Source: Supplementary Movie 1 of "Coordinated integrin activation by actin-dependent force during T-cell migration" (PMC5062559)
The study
The authors insert a FRET tension sensor into the cytoplasmic tails of the integrin LFA-1 (αL and β2 subunits) and image human Jurkat T cells crawling on glass coated with the LFA-1 ligand ICAM-1, to ask about force on the integrin.

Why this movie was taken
It is part of the first test of the sensors in live cells. Cells stably express a sensor (mTFP1 and mVenus joined by an elastic linker) besides their own LFA-1; pulling on the linker lowers FRET. TIRF shows only the cell surface near the glass. Colours are a computed FRET ratio on an inverted heat map (warm = lower FRET, cool = higher FRET), not brightness; black is background or masked. No colour bar is visible in the frames supplied. The file opens with a title card, "Movie 1a"; the labelled clip is b2-TS3, with the sensor within the β2 tail. Other clips, such as the β2-cTerm control (sensor at the tail's end), may be included; this is unsure. One frame per 15 s; clock in seconds, to 630 s in the last frame supplied. Scale bar 5 µm.

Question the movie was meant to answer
Do cells carrying the sensor migrate, and how is the FRET signal distributed across the cell and over time?

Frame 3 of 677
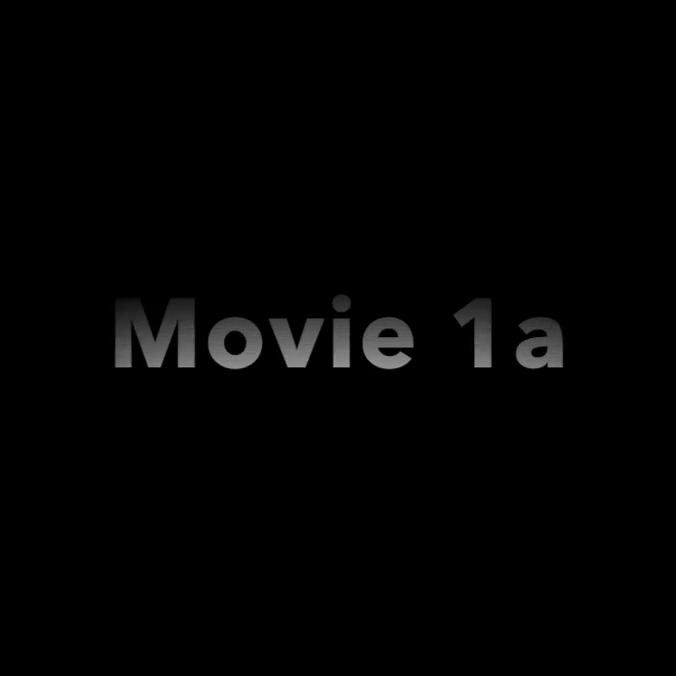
The system is a crawling T cell gripping its substrate through LFA-1, an αLβ2 integrin whose extracellular head binds ICAM-1. In other work, the β2 tail binds talin and kindlin, which couple it to actin. Actin polymerises at the leading edge and flows rearward, so an integrin held by immobilised ICAM-1 should be pulled between ligand and cytoskeleton. That pull is thought to favour the extended, high-affinity state of LFA-1, strengthening adhesion where the cell needs traction, while adhesions must let go at the rear for the cell to advance.

The experiment asks whether the β2 tail actually carries such force. In β2-TS3, mTFP1 and mVenus sit within the tail on an elastic linker, so a load passing through the tail should separate them and lower FRET. A sensor at the tail's end should bear little load, making it the natural control. These Jurkat cells also keep their own LFA-1, so unlabelled integrins probably share the load, and the ratio averages loaded and unloaded sensors at each spot on the glass-facing membrane.

No cell is visible yet: this frame is only the "Movie 1a" title card, so it says nothing about migration, adhesion or tension.

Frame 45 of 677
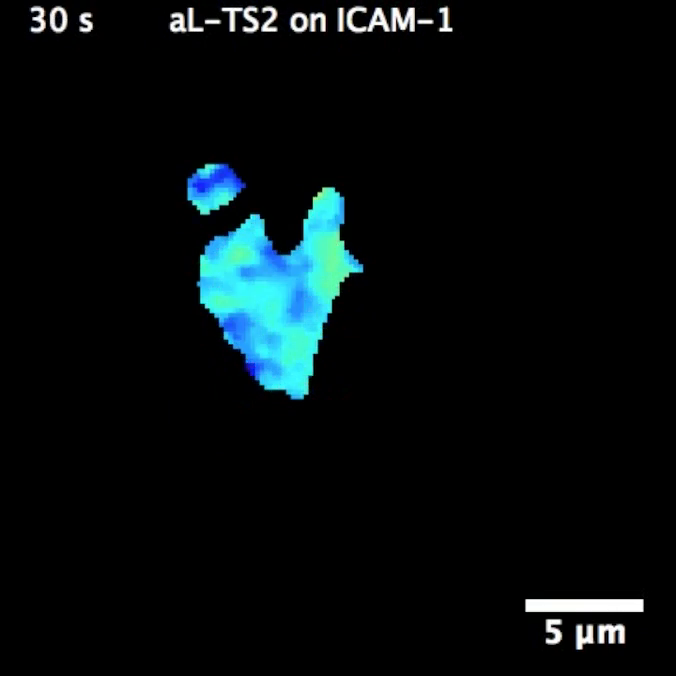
The T cell is crawling on ICAM-1 by pushing new membrane forward faster than it draws in its rear. Over 30 s its contact with the glass changes from an hourglass to a wedge: the broad end extends roughly 2 µm into two lobes, while the opposite end retracts about 1 µm and narrows. Actin polymerisation probably drives the lobes, with contraction and LFA-1 release freeing the rear. The separate patch ahead is probably the same cell touching down, its connecting membrane too high for TIRF or masked out.

The label corrects my earlier expectation: this clip shows αL-TS2, not β2-TS3. Talin and kindlin bind the β2 tail, so αL tests whether its partner chain also carries load. FRET is mostly high and patchy, slightly lower in one front lobe; the rear's distinctly higher FRET at 0 s has become mixed. Without a control, these modest differences cannot be called tension.

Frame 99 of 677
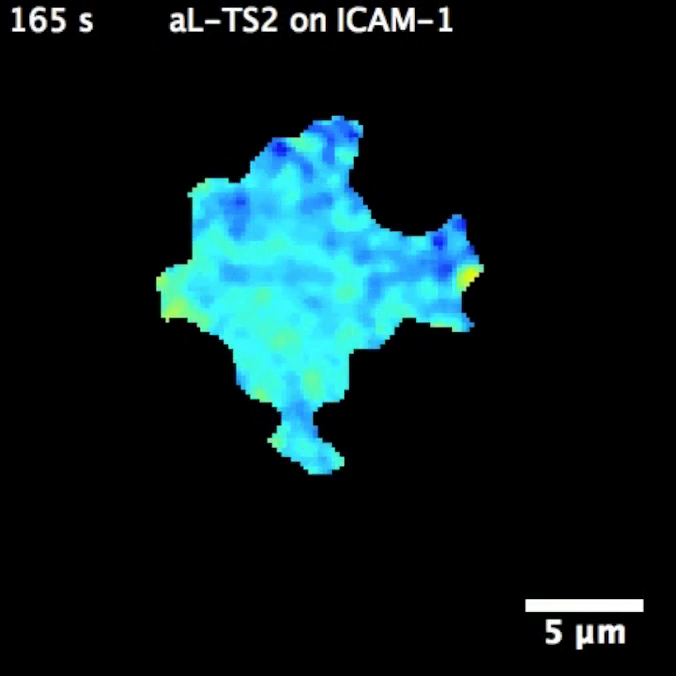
The T cell crawls on until about 75–90 s, then gives up its front–rear polarity and spreads. By 45 s its contact occupies the edge of the separate patch's former position, supporting a single cell. The lobes then merge, the front reaches about 2.5 µm beyond the 30 s lobes by 75 s and the rear draws in further, until by 90 s the footprint is a compact teardrop. After widening slowly and unevenly, it spreads abruptly between 135 and 165 s, from about 7 × 12 to 14 × 15 µm. Lobes push out on several sides, and the former rear re-extends on a thin neck, so the earlier advance is not continued.

Such a burst probably reflects Rac-driven actin polymerisation around much of the perimeter, with new LFA-1–ICAM-1 bonds holding the membrane down; a raised cell flattening into the TIRF layer could contribute.

αL-TS2 FRET stays mostly high despite this near-doubling of contact area, so spreading brings no broad load signal on αL. Slightly lower FRET at two lateral tips could mean local tension, but thin edges give noisy ratios, and other new protrusions show high FRET.

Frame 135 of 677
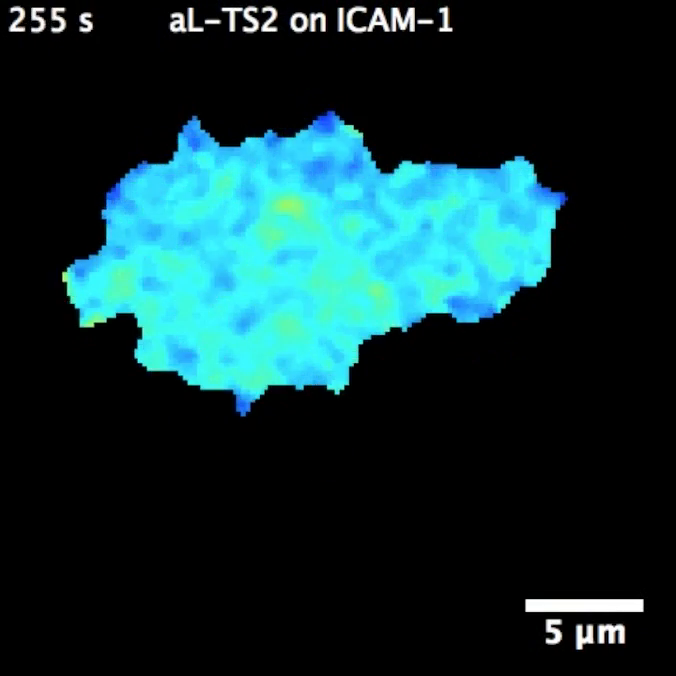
The T cell now spreads sideways, across its former front–rear axis, rather than crawling. The former rear and its neck leave the contact by 180 s, while the membrane between the lobes fills in, widening the footprint from about 14 to 21 µm by 210 s. Width then fluctuates. Protrusion from both ends with little net travel suggests competing actin-driven fronts, held by LFA-1 but with no dominant rear.

At 240 s one end loses a notch about 5 µm deep, which is filled by 255 s. Regrowth this fast would be demanding for actin protrusion alone, so the membrane probably lifted out of the TIRF layer and resettled, though brief masking is possible.

αL-TS2 FRET stays high. The lower FRET at the two lateral tips does not persist, weakening the local-tension reading. From 195 to 240 s the margin opposite the former rear shows the highest FRET, then becomes more mottled, so this protruding edge gives no sign of extra αL load.

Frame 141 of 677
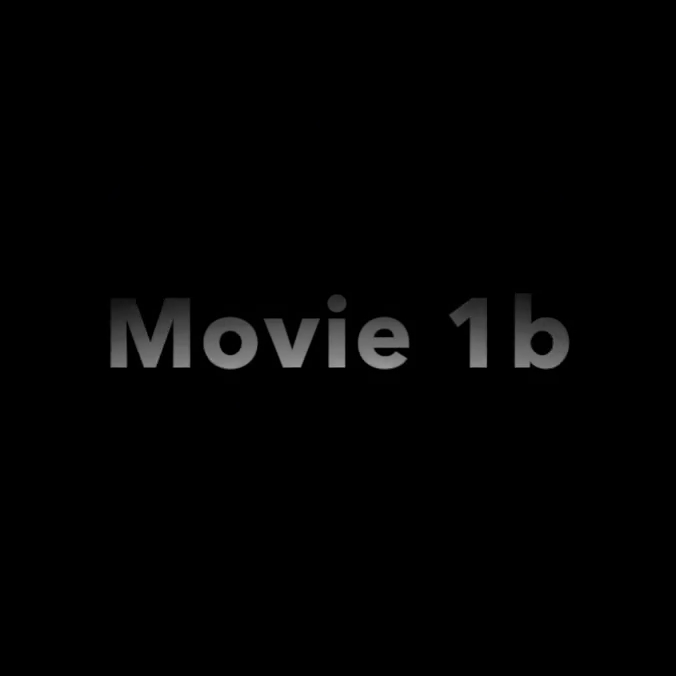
No biology can be read here: the αL-TS2 clip has ended and the "Movie 1b" card introduces another, so the cell's disappearance is an edit, not detachment from ICAM-1. When last seen at 255 s, the T cell was still broadly spread. The clip shows that a cell carrying the αL sensor can adhere, protrude and briefly crawl, but its own LFA-1 may have supported much of this.

αL FRET stayed mostly high through both crawling and spreading, with no lasting low-FRET zone at protruding edges. That fits little load through the αL tail, but also a minority of loaded sensors hidden in the average.

If the next clip is β2-TS3, lower FRET where the cell protrudes would fit talin and actin pulling on the β2 tail. The β2-cTerm control would be the fairer baseline, because a sensor's position in a different tail can itself change FRET.

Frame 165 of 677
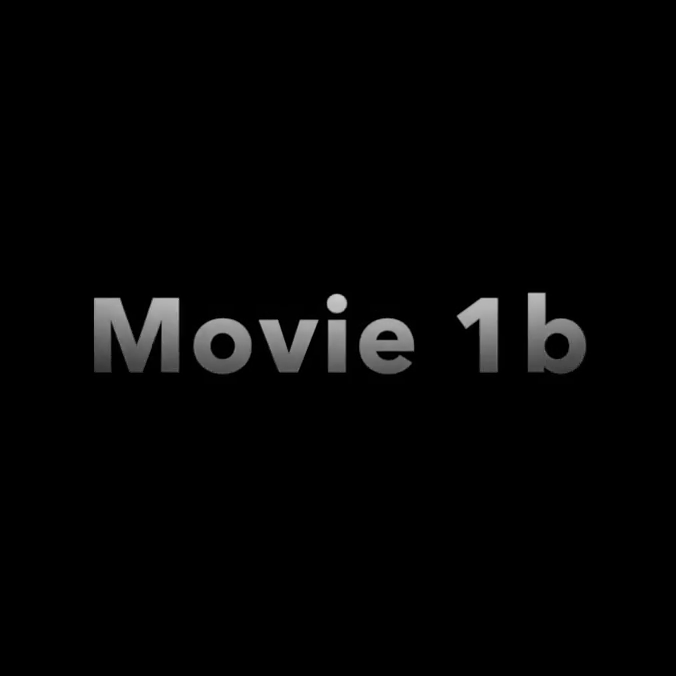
No T cell is in view: only the "Movie 1b" card shows throughout and is now fading, so this interval adds nothing about LFA-1, adhesion or force. The card does not name the sensor, so whether the next cell carries αL-TS2, β2-TS3 or the β2-cTerm control remains open until its label appears.

The next clip will probably show a different cell with its own clock, so its shape and FRET should not be read as a continuation of the spread αL-TS2 cell. Since that cell switched from crawling to spreading on its own, a FRET difference between clips could reflect migratory state as well as the sensor's place in the integrin. A low-FRET zone that stays with a protruding front as the cell moves would be stronger evidence of load than a difference in overall ratio.

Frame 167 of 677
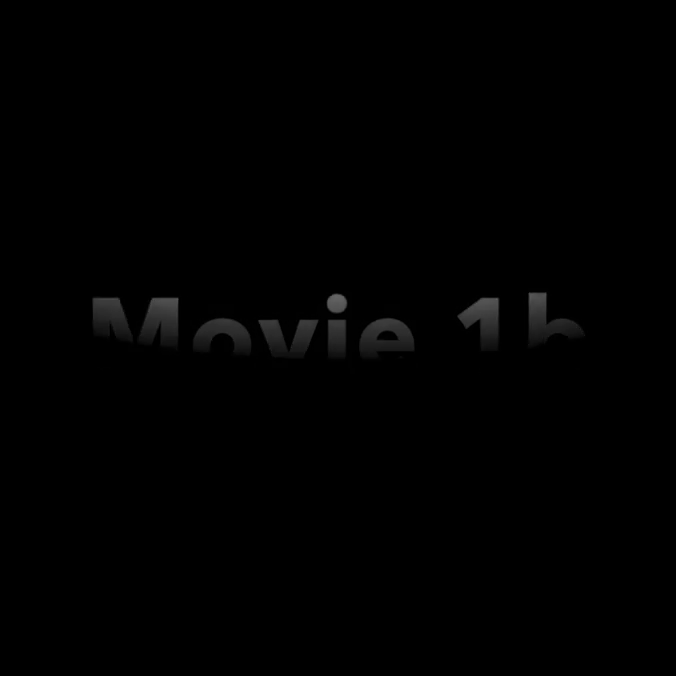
Still no T cell is on view: the "Movie 1b" card is simply fading out, so nothing about LFA-1, actin or adhesion has changed. Even with the frame brightened, no cell contact, sensor label or clock can be made out, so the dark field does not mean a cell has detached or FRET has been lost.

The open question stays as it was: whether the next sensor sits in the αL or the β2 tail, and whether any low-FRET zone follows the protruding front as that cell moves.

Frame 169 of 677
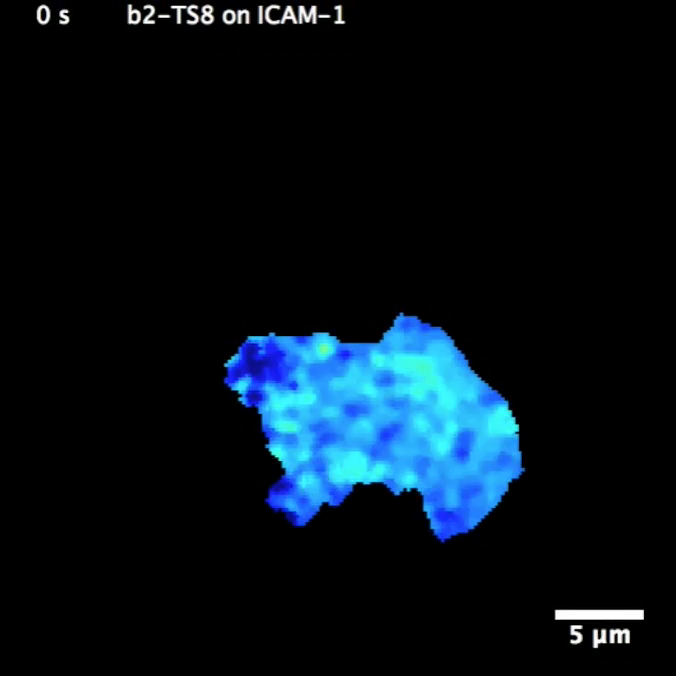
A different T cell is now gripping ICAM-1 through a broad contact of about 17 × 13 µm, and this one carries a β2-tail sensor, β2-TS8. That puts the sensor in the chain that binds talin and kindlin. The "8" probably marks another insertion site; if so, its load and resting FRET may differ from those of β2-TS3.

The cell looks polarised, with a wide convex margin opposite two small lobes, perhaps an actin-driven front and a rear still held by adhesions. One time point cannot show which way it is moving.

β2-TS8 FRET is highest in the two lobes and somewhat lower in patches through the body and toward the broad side. That would fit more load where actin flow engages LFA-1, and relaxed integrins at a rear. However, the lower-FRET patches also lie between the lobes and do not form a front band. Tension remains a guess until they are seen to follow protrusion.

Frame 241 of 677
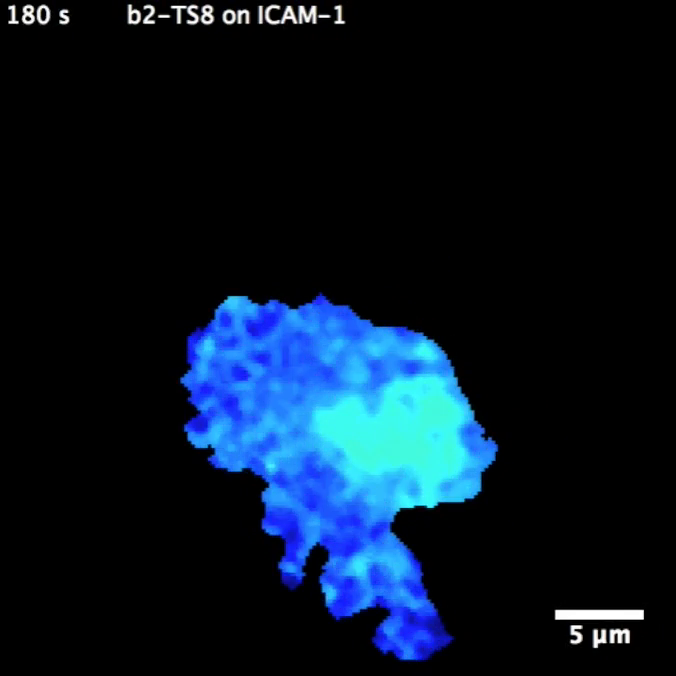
The T cell forms a large low-FRET zone in its contact while sending protrusions out elsewhere. β2-TS8 FRET rises across most of the contact during the first minute. Against that, a low-FRET streak appears at the broad margin at 45 s, is about 5 µm long at 60 s, and by 90 s has become a zone of about 9 × 5 µm. The zone then stays nearly fixed relative to the glass and grows from about 29 to 40 µm² by 180 s, its FRET recovering slightly.

Meanwhile, the lobed end advances about 2–3 µm and the broad margin draws back about 1.5 µm, so my earlier front–rear guess was probably reversed. One process is out by 15 s and gone by 90 s; another extends between 120 and 180 s. Both keep mostly high FRET, as does most of the advancing end, so low FRET does not follow protrusion.

The zone may be a patch of loaded LFA-1 under the cell body; in other work, migrating T cells concentrate high-affinity LFA-1 in a mid-cell "focal zone" [PMC10137042]. However, its ratio is several times more even than in the surrounding contact, and it recovers nearly uniformly across the zone. A field of separately loaded integrins should vary more, so a dense sensor or intracellular pool that saturates the detector is at least as likely.

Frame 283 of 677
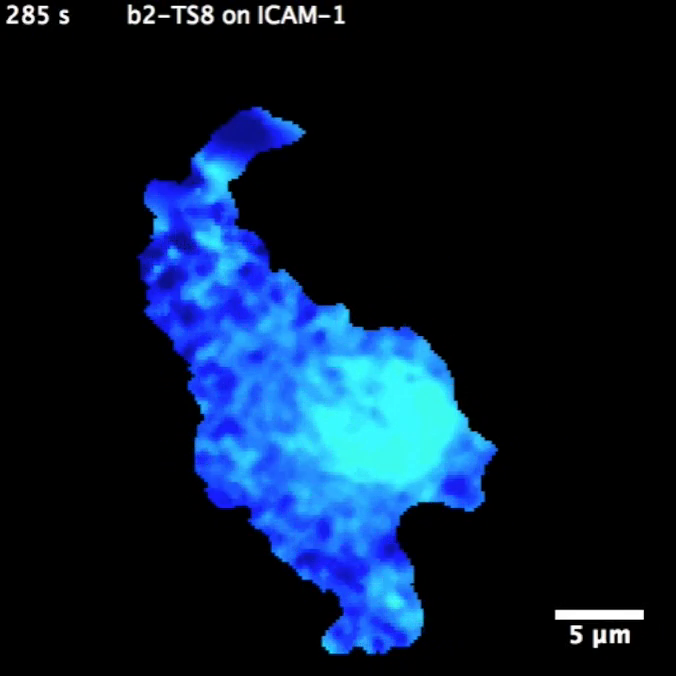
The T cell pushes out a new arm from one corner of its advancing end, so its contact stretches from about 23 to 32 µm long while the body stays in place. A short projection at 195 s does not last. A thin process appears by 225 s and reaches about 10 µm past the old margin by 240 s, and by 285 s its base has widened to about 5 µm. Probably an actin-driven process explores first, then LFA-1 binding to ICAM-1 helps broader membrane settle behind it. Growth this fast may also include raised membrane dropping into the TIRF layer. The older process on another side persists, so the cell is stretched between competing protrusions.

β2-TS8 FRET stays high through most of the new arm: mottled in its base, unusually smooth near the tip, where weak signal makes the ratio hard to trust. A small, much lower-FRET spot at its base at 240 s is gone by 255 s; it could be brief load, but thin edges give noisy ratios. The large low-FRET zone becomes rounder but hardly moves, which associates it with the cell body rather than protrusion.

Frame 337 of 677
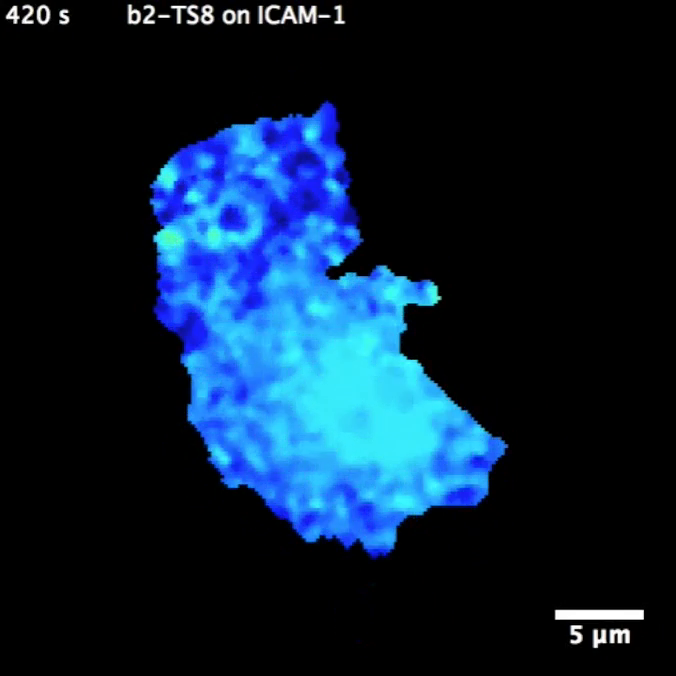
The T cell resolves its competition between protrusions: the new arm becomes a broad front while the opposite process withdraws. Thin extensions keep probing and changing shape at the arm's tip until 375 s, when a wider sheet lies beside it. By 390 s this area is mottled contact, and by 420 s the arm is about 11 µm wide. The opposite end retracts only about 1 µm up to 375 s, then about 5 µm more by 420 s. That order suggests actin-driven membrane settled onto ICAM-1 and gained grip before contraction and LFA-1 release freed the other end. A thin side process also grows from 390 s.

Most of the winning front still has high β2-TS8 FRET. Its scattered lower-FRET spots move or vanish between frames, so they could be brief loading or noise in weakly contacting membrane; the tip's smooth ratios are probably also unreliable. The central low-FRET zone stays with the body. Its boundary blurs after 375 s and its FRET recovers by a small, nearly uniform step across the whole zone, which fits saturated signal under a ratio or bleaching adjustment better than load easing at many separate LFA-1 sites.

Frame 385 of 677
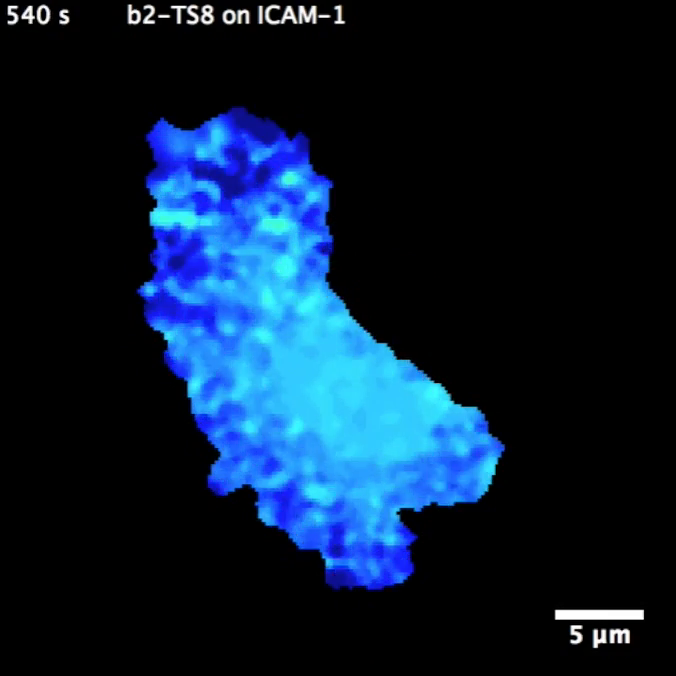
The T cell stalls instead of following its new front. The arm's tip gains no lasting ground: it draws back about 1 µm by 480 s, regains most of that by 540 s, and the arm narrows slightly to about 10 µm. A thin process on the arm's outer flank at 465 s lasts one frame. At the opposite end, a lobe about 5 µm wide grows out roughly 2.5 µm, mostly after 525 s. The competition I called resolved has therefore reopened, probably because actin keeps pushing at both ends without enough contraction or adhesion release to select a rear.

The thin side process leaves an isolated tip at 450 s and is gone by 465 s, suggesting that the tip stayed on ICAM-1 after its connecting membrane lifted. The concave margin beside it then smooths, as expected of a contractile edge spanning two anchored regions.

β2-TS8 FRET is highest in the thin tip extension at 510 s; a low-FRET strip on the same margin at 525 s is gone at 540 s, so the arm's tip shows no lasting load signal. Lower-FRET spots recur from 480 s at the arm's base; they shift but stay in that region, making local load possible but unproven. The body's low-FRET zone remains in place as its ratio keeps easing almost uniformly, again more like a saturated or dense sensor pool than a field of individual adhesions.

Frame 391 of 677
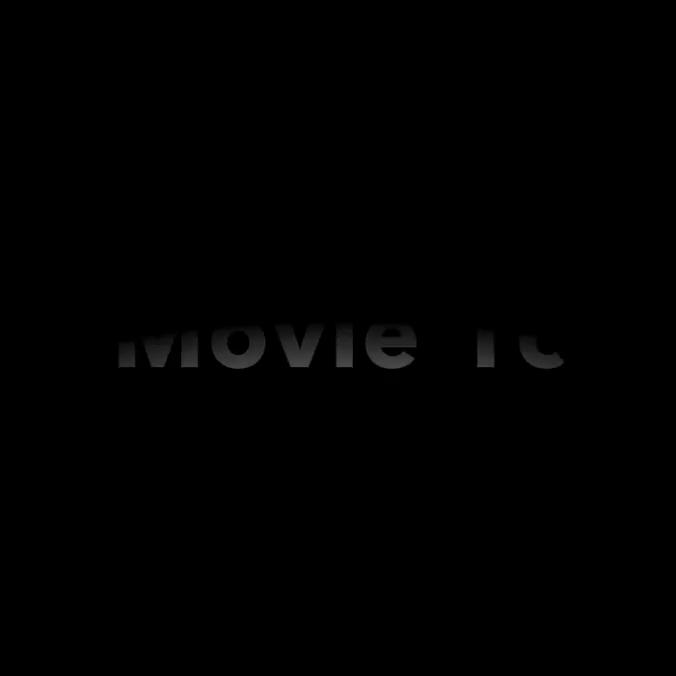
No biology can be read here: the β2-TS8 clip has ended and a "Movie 1c" card is appearing, so the T cell's disappearance is an edit, not release from ICAM-1. When last seen at 540 s, it was still broadly attached, with protrusions at both ends.

That clip shows that a cell carrying a β2-tail sensor can adhere and extend repeatedly, but it stretched and reshaped more than it travelled. Its one lasting low-FRET zone stayed under the body, while most new protrusions kept high FRET. This gives little support for high β2 load at advancing edges, although unloaded sensors could mask a loaded minority, and the label does not say whether site 8 lies where the tail bears load. The zone's evenness and uniform slow recovery make a saturated or internal sensor pool at least as likely as tension; another β2-TS8 cell filmed in the same study shows no such zone while polarised on ICAM-1.

The card does not name the next sensor. If it is β2-TS3, the useful test is whether lower FRET appears in a moving front and travels with it; a body-centred zone like this one would instead raise suspicion of sensor density or internal pools.

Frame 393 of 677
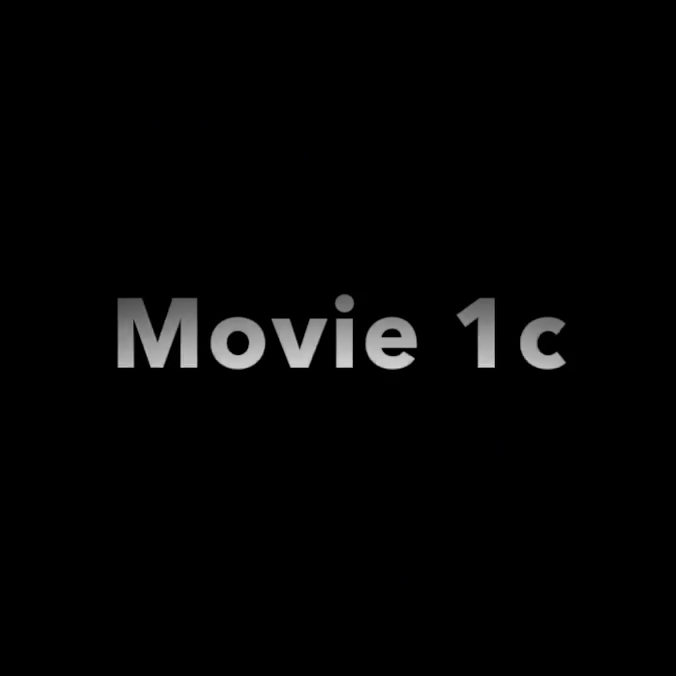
No T cell is in view: the "Movie 1c" card is only becoming fully visible, so this interval adds nothing about LFA-1, adhesion or force. The card gives neither a sensor name nor a clock, so β2-TS3 and the β2-cTerm control both remain possible until the clip's label appears.

The next cell will probably be a new one, and two cells so far, one per sensor, cannot separate the effect of sensor position from ordinary cell-to-cell variation. Both of those cells also spread or stretched more than they travelled. A steadily migrating cell would therefore be the more useful test, because its front, body and rear could be told apart by movement, and any low-FRET zone could be assigned to one of them.

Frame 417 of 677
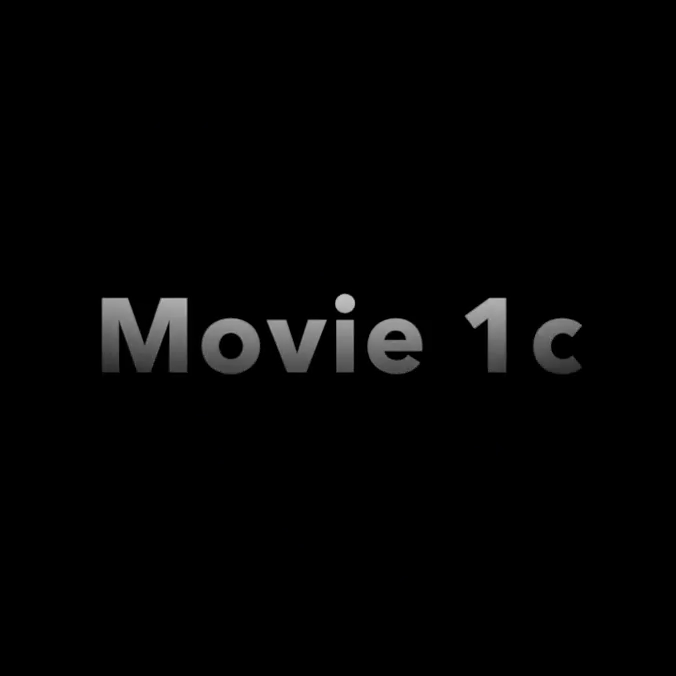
No T cell is in view: the "Movie 1c" card holds throughout and is now fading out, so nothing about LFA-1, adhesion or force can be read, and no sensor label or clock has appeared yet.

What the next cell can settle depends on its sensor. If it carries β2-TS3, a lower FRET that moves with an advancing front would fit talin-linked actin pulling on ligand-bound LFA-1. If it carries the β2-cTerm control, a low-FRET zone under the body like the one in the β2-TS8 cell would argue against tension there, because a sensor at the tail's end should bear little load. Uniformly high FRET in a control would leave tension possible for β2-TS8 but would not prove it, since one cell per sensor still leaves cell-to-cell variation and differences in sensor density uncontrolled.

